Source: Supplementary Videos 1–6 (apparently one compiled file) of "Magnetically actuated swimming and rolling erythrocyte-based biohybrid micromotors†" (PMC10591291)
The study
The authors biotinylate bovine red blood cells (about 7 µm), attach streptavidin-coated magnetic beads (0.21 µm) and study their motion in uniform rotating magnetic fields (10 mT).

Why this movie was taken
Video 1 compares cells incubated with beads with biotin (specific binding) or without it (non-specific binding), field off and on (x-y plane, 4 Hz). If present, the later parts film bead-bearing cells in PBS near the substrate (Video 2) and about 50 µm above it (Video 3), both in a y-z field; under a y-z field for 50 s, x-y for 5 min, then y-z for 50 s (Video 4); and under open-loop changes of field direction near the surface (Video 5) and in bulk fluid (Video 6), 4 Hz. No fluorescent marker is described; images are greyscale. The last frame has a 10 µm scale bar. Frame interval not stated.

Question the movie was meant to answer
How do the cells respond to the field, with or without biotin, and does any motion depend on distance from the surface, field direction or time under the field?

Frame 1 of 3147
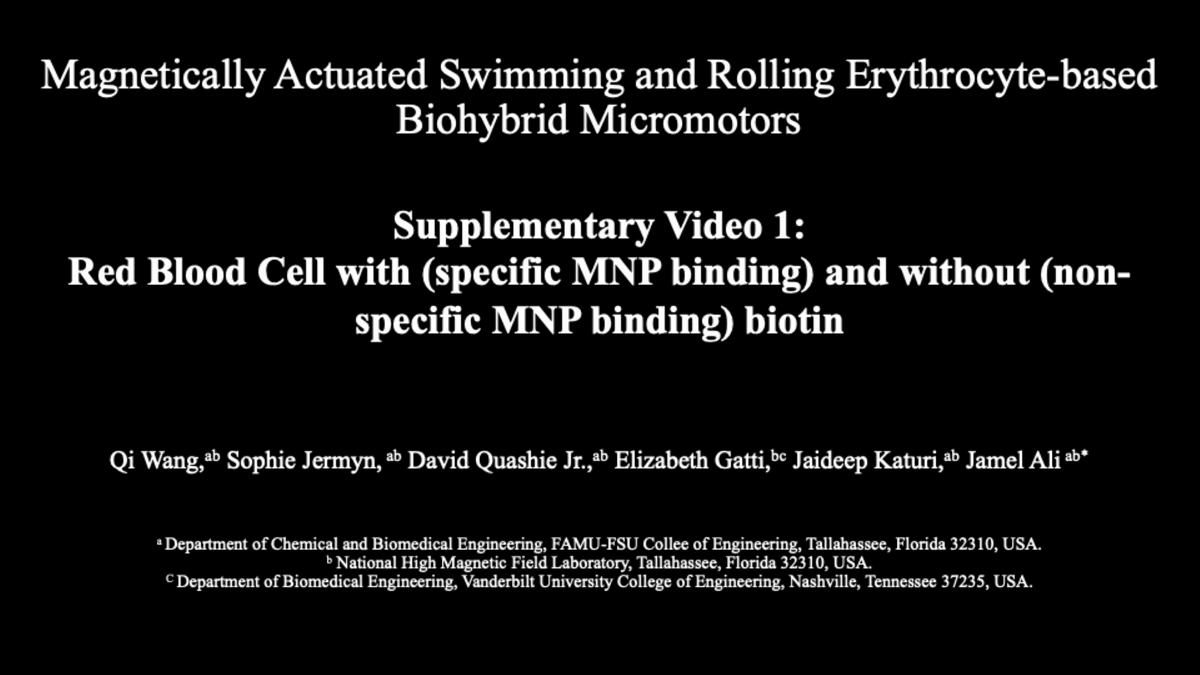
The system is a bovine red blood cell turned into a passive magnetic rotor. A mature mammalian erythrocyte has no nucleus, flagella or crawling machinery. It is a haemoglobin-filled sac whose flexible membrane, supported by a spectrin-actin skeleton, normally deforms as blood flow carries it along. Here, biotin on the cell surface, probably linked mainly to membrane proteins, captures streptavidin-coated beads through one of the tightest non-covalent bonds known. The beads supply the magnetic moment, and the membrane and its skeleton must pass their torque to the whole cell.

A uniform field twists a magnetic moment but does not pull it along, so a responding cell should first of all rotate. At this scale viscosity dominates, and net travel needs broken symmetry: a nearby wall to roll against, or an uneven, chiral cell-bead shape that couples spin to swimming.

The first test asks whether biotin is needed for the beads to hold firmly enough to turn the cell in the x-y field; without it, only weak non-specific adsorption should remain. The opening card announces this comparison but shows no cells, so bead attachment, cell shape and the field-off state cannot yet be judged.

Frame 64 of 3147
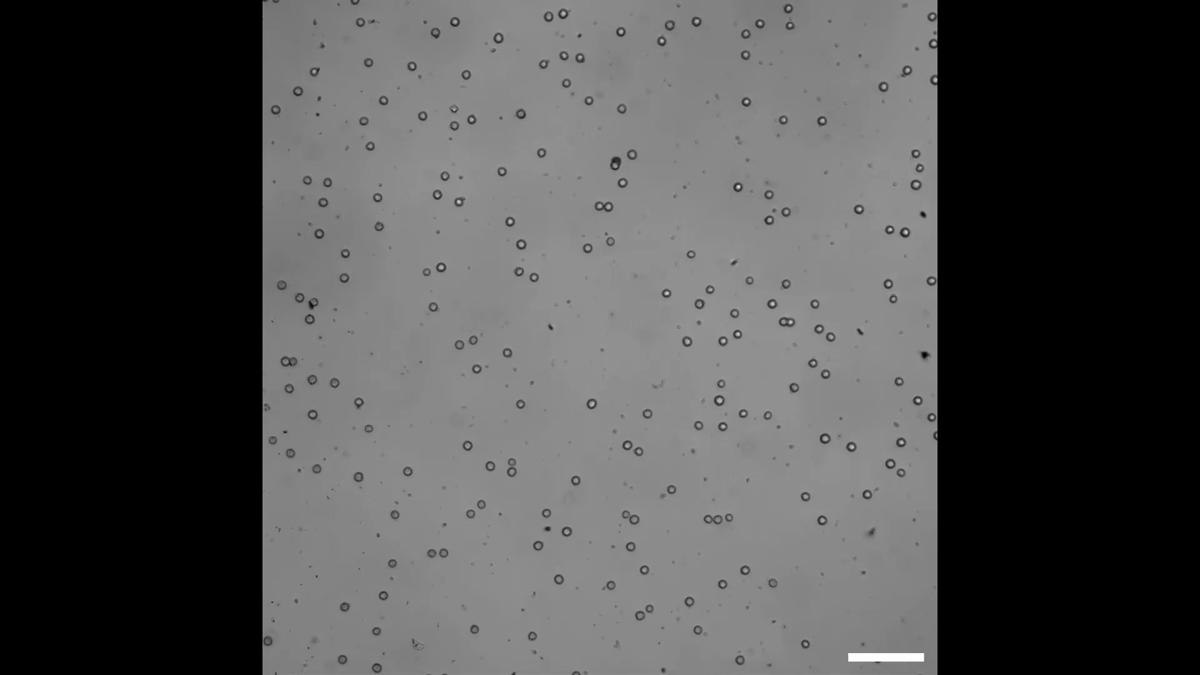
The red cells sit as a sparse, mostly single-cell population, so most of them would be free to turn without pulling on a neighbour. There are a few touching pairs but no stacks. That fits washed cells in buffer, since plasma proteins such as fibrinogen normally drive stacking, and bovine cells are known to stack poorly anyway.

Nearly every cell has a round outline with a dark rim and bright centre, arising from refraction. This suggests intact cells probably settled near the substrate, but it cannot distinguish a dimpled disc lying flat from a swollen sphere.

Most cells carry no obvious dark load. A single 0.21 µm bead would be hard to see at this magnification, so this does not prove they are bead-free. The few compact dark clumps, some free and some touching a cell, are probably bead aggregates. Contact alone does not show biotin-streptavidin bonding. The frame names neither the biotin condition nor the field state, and as the first view of cells it cannot yet show rotation.

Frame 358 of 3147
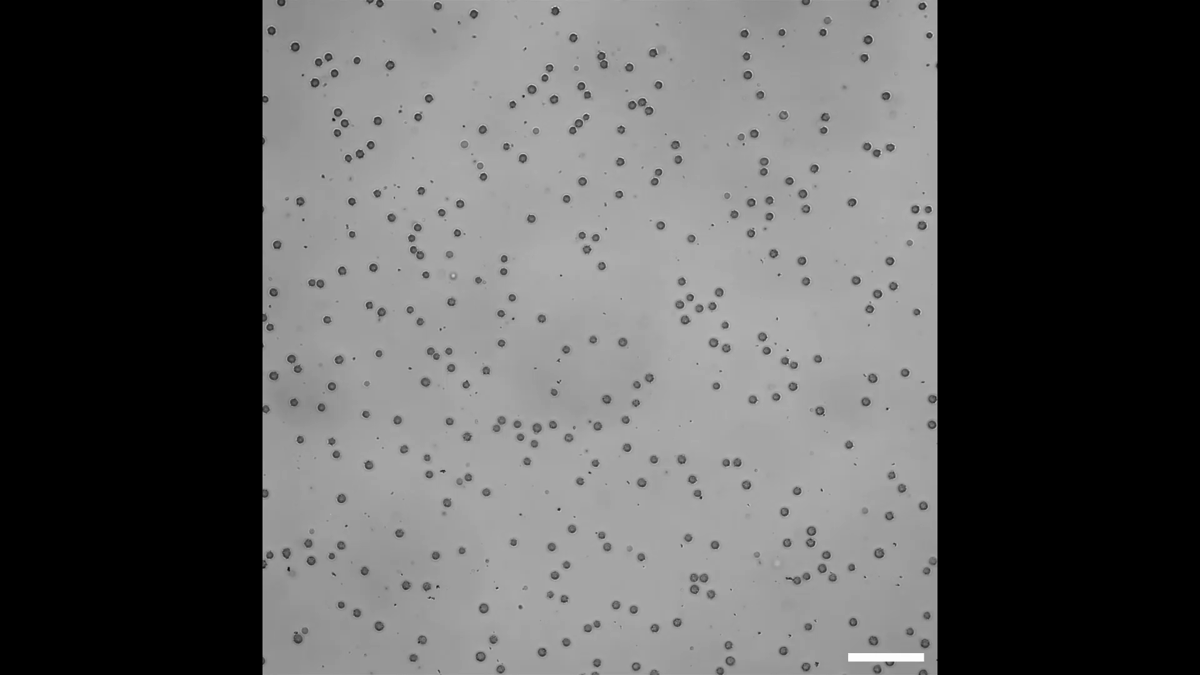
With biotin present, switching on the field sets many of the red cells wobbling in place, and the bead-rich clusters turn outright. With the field off, the cells are almost motionless. Once it comes on, about two in five shift by more than 4% of a cell diameter from view to view, neighbours move independently, and some rims change orientation by tens of degrees. A few cells carry small tags, probably beads, that swing round their edge. This individual response fits firmly held, uneven magnetic loads that rock or spin the cell. Net travel stays far below a cell diameter for most, as expected when the spin axis stands upright and there is no wheel-like traction.

The dark elongated clump beside one cell points a new way in each view, and a large clump enters after switch-on and revolves with several attached cells. These are probably bead aggregates with large moments; drift or flow could have brought the large one in.

A different, denser population then appears, perhaps the no-biotin control, though unlabelled here. Its darker cells have scalloped outlines, suggesting crenation (echinocytes), which ATP loss, high pH or glass contact can cause. Any comparison must allow for this shape difference.

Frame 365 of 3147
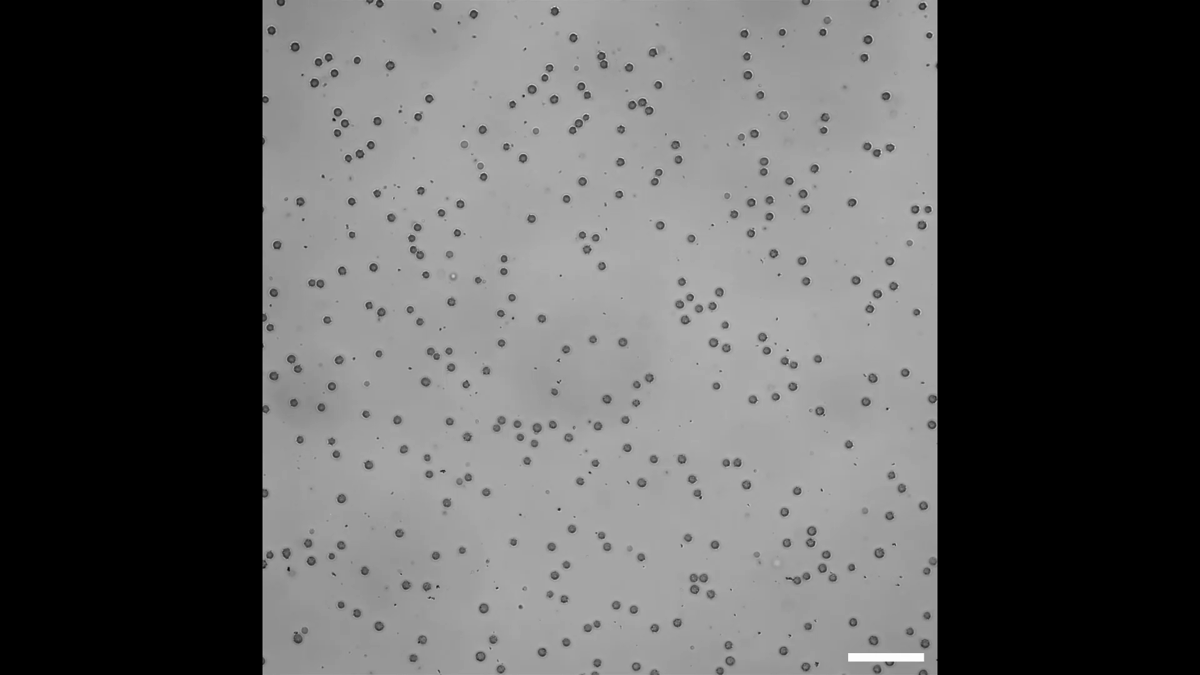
The crenated red cells, probably the no-biotin sample, hold their positions over these seven frames, and the loose dark particles between them, probably bead aggregates, barely move either. Neither drift nor field-driven travel is therefore evident. This does not yet show that non-specific binding fails, because the field state is unlabelled and the interval is short.

The scalloped outlines could help later: bumps on a cell's edge act as orientation marks that a smooth round cell lacks. I see no clear turning of the more spiky cells here, though two views alone could miss a regular spin. The bumps are probably membrane spicules, but some could be small bead clumps stuck to the surface.

A few cells are much paler and smoother than their neighbours. They may be ghosts that have lost haemoglobin through a leaky membrane, since haemoglobin gives an intact cell much of its absorption and refractive contrast. Different focal height is an alternative.

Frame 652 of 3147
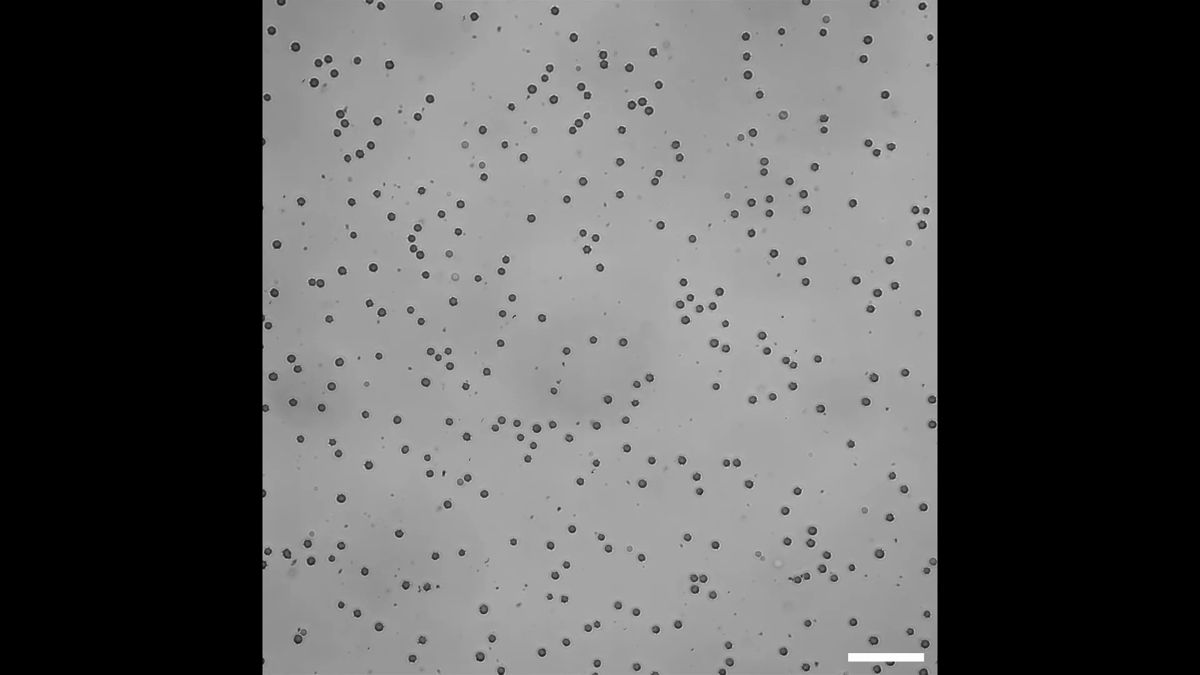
Without the biotin-streptavidin link, the red cells neither travel nor visibly turn in the field. This is now confirmed as the non-specific control, first with the field off, then on. Single cells, pairs and small groups keep almost the same arrangement, with a median net shift of about a twentieth of a cell diameter and no common direction. Their view-to-view jitter barely rises after switch-on, and nearly all cells keep the bumps on their edges at the same angle, so slow or irregular spin is unlikely. In the biotin sample, by contrast, about two in five cells began to wobble individually. Most control cells therefore probably carry too little firmly held magnetic load for the field to turn them.

The loose particles show that the field is acting: with it on, many stretch into short dashes that point different ways from view to view. Magnetised beads are known to attract end to end into chains that turn with the field, so the chains rotate while the cells stay uncoupled. A gradual focus change also darkens the cells, but the scalloped outlines persist through it, which supports crenation.

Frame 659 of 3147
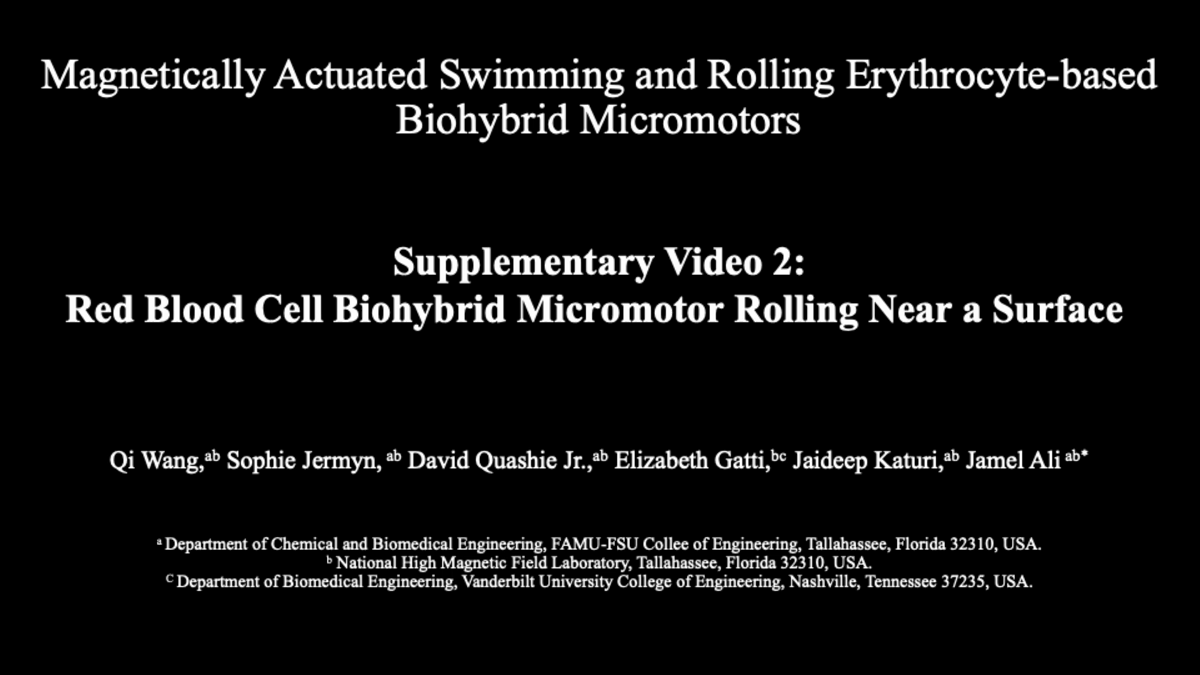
The no-biotin red cells stay put to the end of the control: the last views show the same pairs and small groups with no visible displacement, though so short a stretch adds little. Several of these cells still have bumpy edges, in keeping with crenation.

The card for Video 2 confirms that the films are joined and moves the question from attachment to traction. In a y-z field, the rotation axis should lie parallel to the substrate, so a bead-bearing cell would turn like a wheel. Drag in the thin fluid layer against the wall can then convert spin into travel perpendicular to that axis. A 7 µm cell rolling without slip at 4 Hz would cover about 90 µm/s, but lubricated rollers usually slip and go much slower. "Rolling" is so far the authors' term; no cell is in view to test it.

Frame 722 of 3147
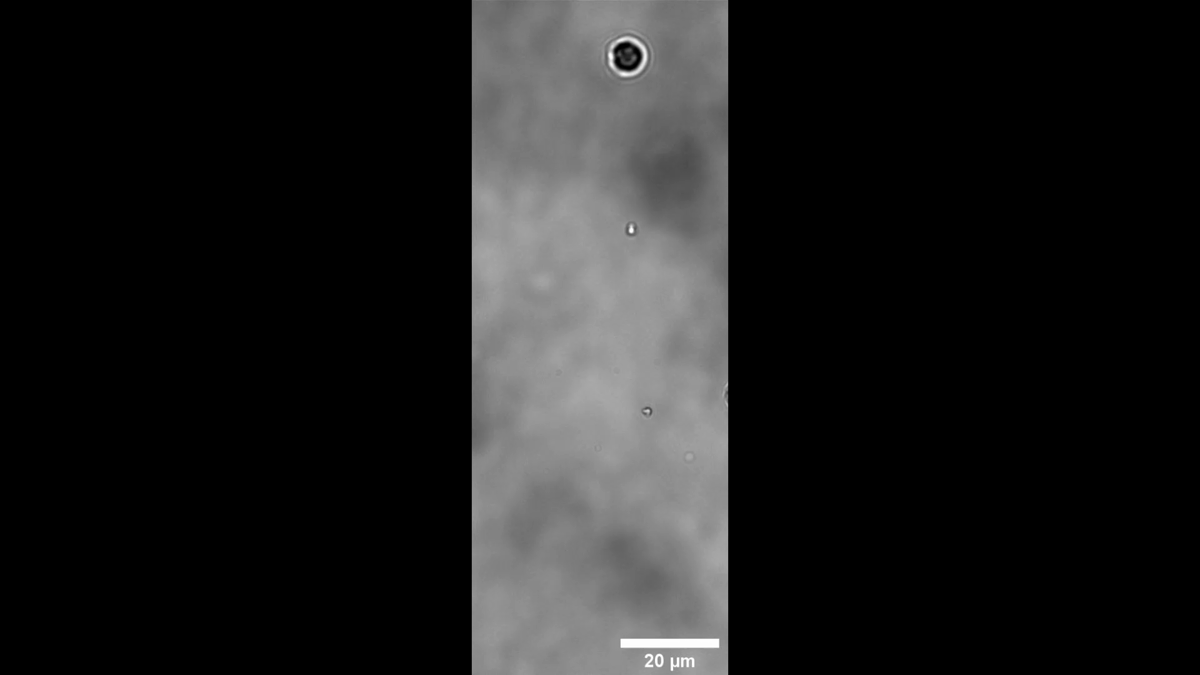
The rolling test starts with one nearly isolated red cell, so any travel can be read without neighbours pulling on it or stirring the fluid nearby. Its dark body measures about 6-7 µm against the scale bar, as expected for a bovine erythrocyte. Its round outline could mean a disc seen face-on or a rounded, swollen cell.

The mottled, dark interior might be bound beads, but haemoglobin absorption, surface bumps or focus could also produce it, so the magnetic load is unproven. The two small particles near the cell's level of focus are roughly 2 µm across, too large for single 0.21 µm beads; they may be aggregates or debris.

This single view shows no motion yet. If the cell is a disc, turning end over end should periodically narrow its outline, whereas a disc standing like a wheel would stay edge-on. The small particles can help separate rolling from flow, unless they are stuck to the substrate or magnetic themselves.

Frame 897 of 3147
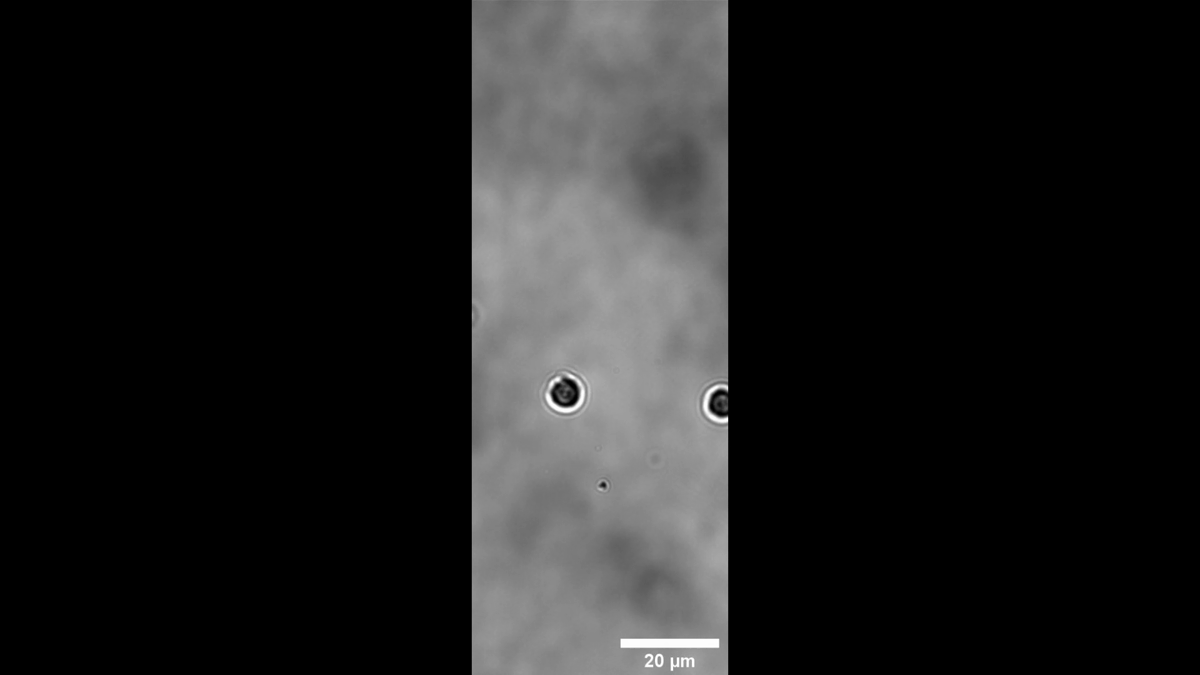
The red cell has become a traveller: it covers about 66 µm, roughly nine cell diameters, mostly in one direction, with about 12 µm of sideways drift. A second red cell that comes into view at the edge advances only about 2 µm that way, so uniform flow cannot explain the run. It may carry fewer beads or be stuck to the substrate. The run therefore supports traction against the wall, with bead torque spinning the cell.

Progress is uneven: moderate at first, then slow, then about twice as fast late in the run, probably as slip, gap height or substrate contact varies. The outline stays round, favouring a rounded, swollen cell over a flipping disc. A dark notch and the inner marks shift repeatedly, the notch appearing now at the trailing edge and now at the leading edge, as rolling predicts. The views are too sparse to time the turns.

Two small particles move 12–18 µm in the rolling direction and also sideways the same way as the cell, one of them defocusing as it goes. A weak cross-current probably adds the cell's sideways drift; fluid pushed by the cell, or magnetic rolling of the particles, could contribute.

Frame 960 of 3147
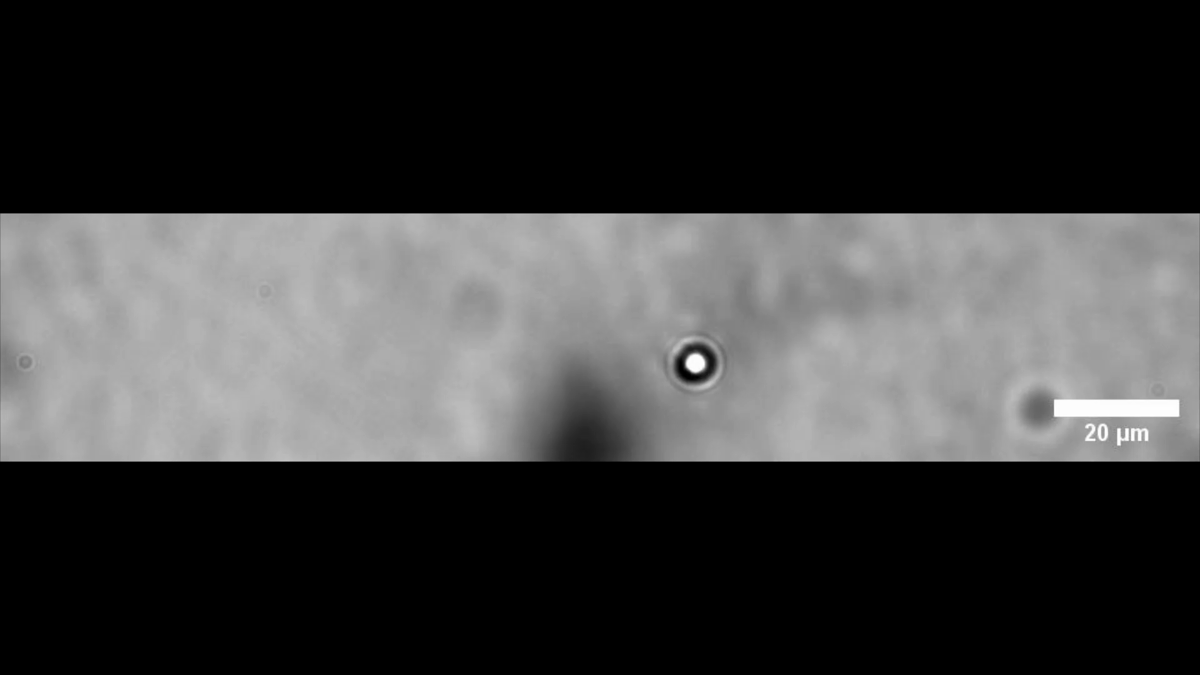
The question now shifts from traction to swimming: the card introduces Video 3, and a new red cell appears as the candidate swimmer in bulk fluid. About 50 µm up, roughly seven cell diameters, the wall should give a spinning cell very little to push against. Any sustained travel would then need an uneven bead load or cell shape that couples rotation to translation, or else flow.

The cell's dark rim is about 7 µm across and nearly circular, with a bright centre probably made by a rounded, haemoglobin-rich cell acting as a lens. That optical pattern depends on focus, so it does not show a different cell shape from the darker roller. No bead patch is visible, leaving the required asymmetry unproven.

A blurred, cell-sized body nearby is probably another red cell at a different height, and could serve as a rough flow marker. Red cells are denser than PBS and typically sink 1–2 µm/s, so height may change too. This single view shows no motion yet.

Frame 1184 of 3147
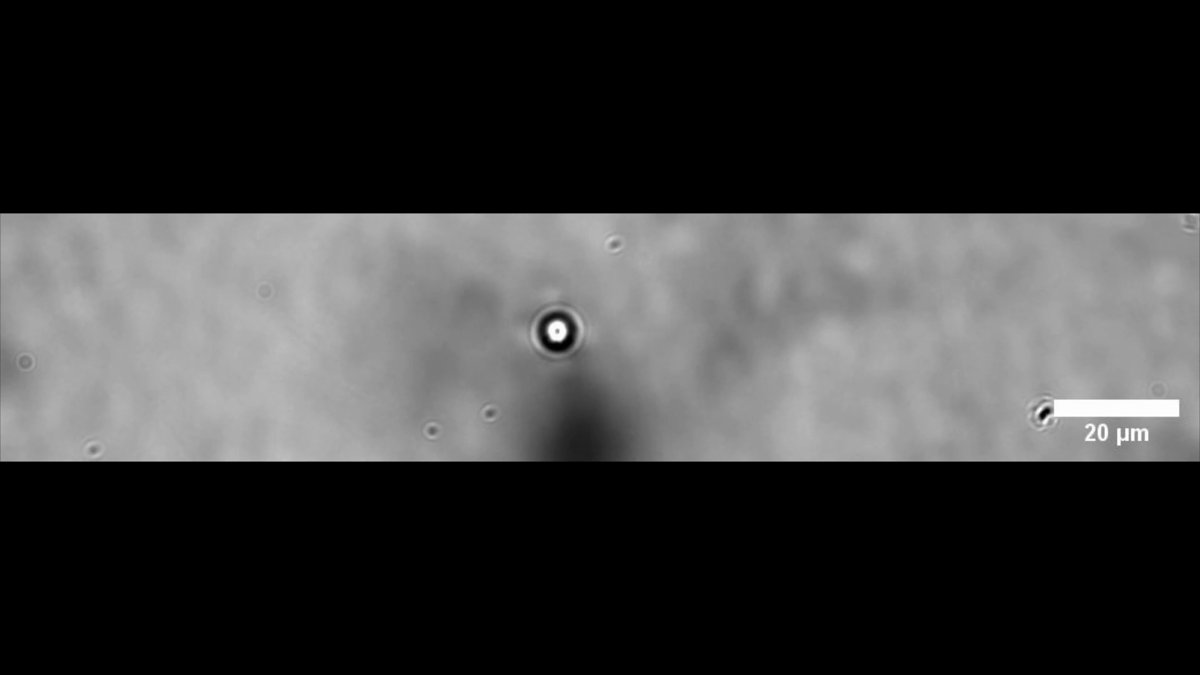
In bulk fluid, the red cell does travel: it moves about 22 µm, roughly three diameters, mostly in one direction and with its outline still round. Half of that path comes in the first third, and it then slows markedly. The travel runs almost at right angles to the near-wall roll in Video 2, although both use a y-z field. If the camera and field axes were kept the same, the cell moves along the spin axis, as a chiral swimmer would, not across it like a wheel. Flow could still carry it, and no turning is resolved. For an instant the cell comes into sharp focus and shows a few bright grains near one edge, a possible but unproven uneven bead load.

The cell is probably also sinking. Small particles sharpen one after another with only about 1 µm of sideways shift, as if the focal plane were approaching the substrate where they rest, yet the cell remains fairly close to focus. Haemoglobin makes it denser than PBS, and beads add weight. Slowing near the wall would fit a slow current weakening toward the surface.

I correct my last note: the blurred body resolves into a compact, elongated particle about 2–3 µm long, probably a bead aggregate, not another cell.

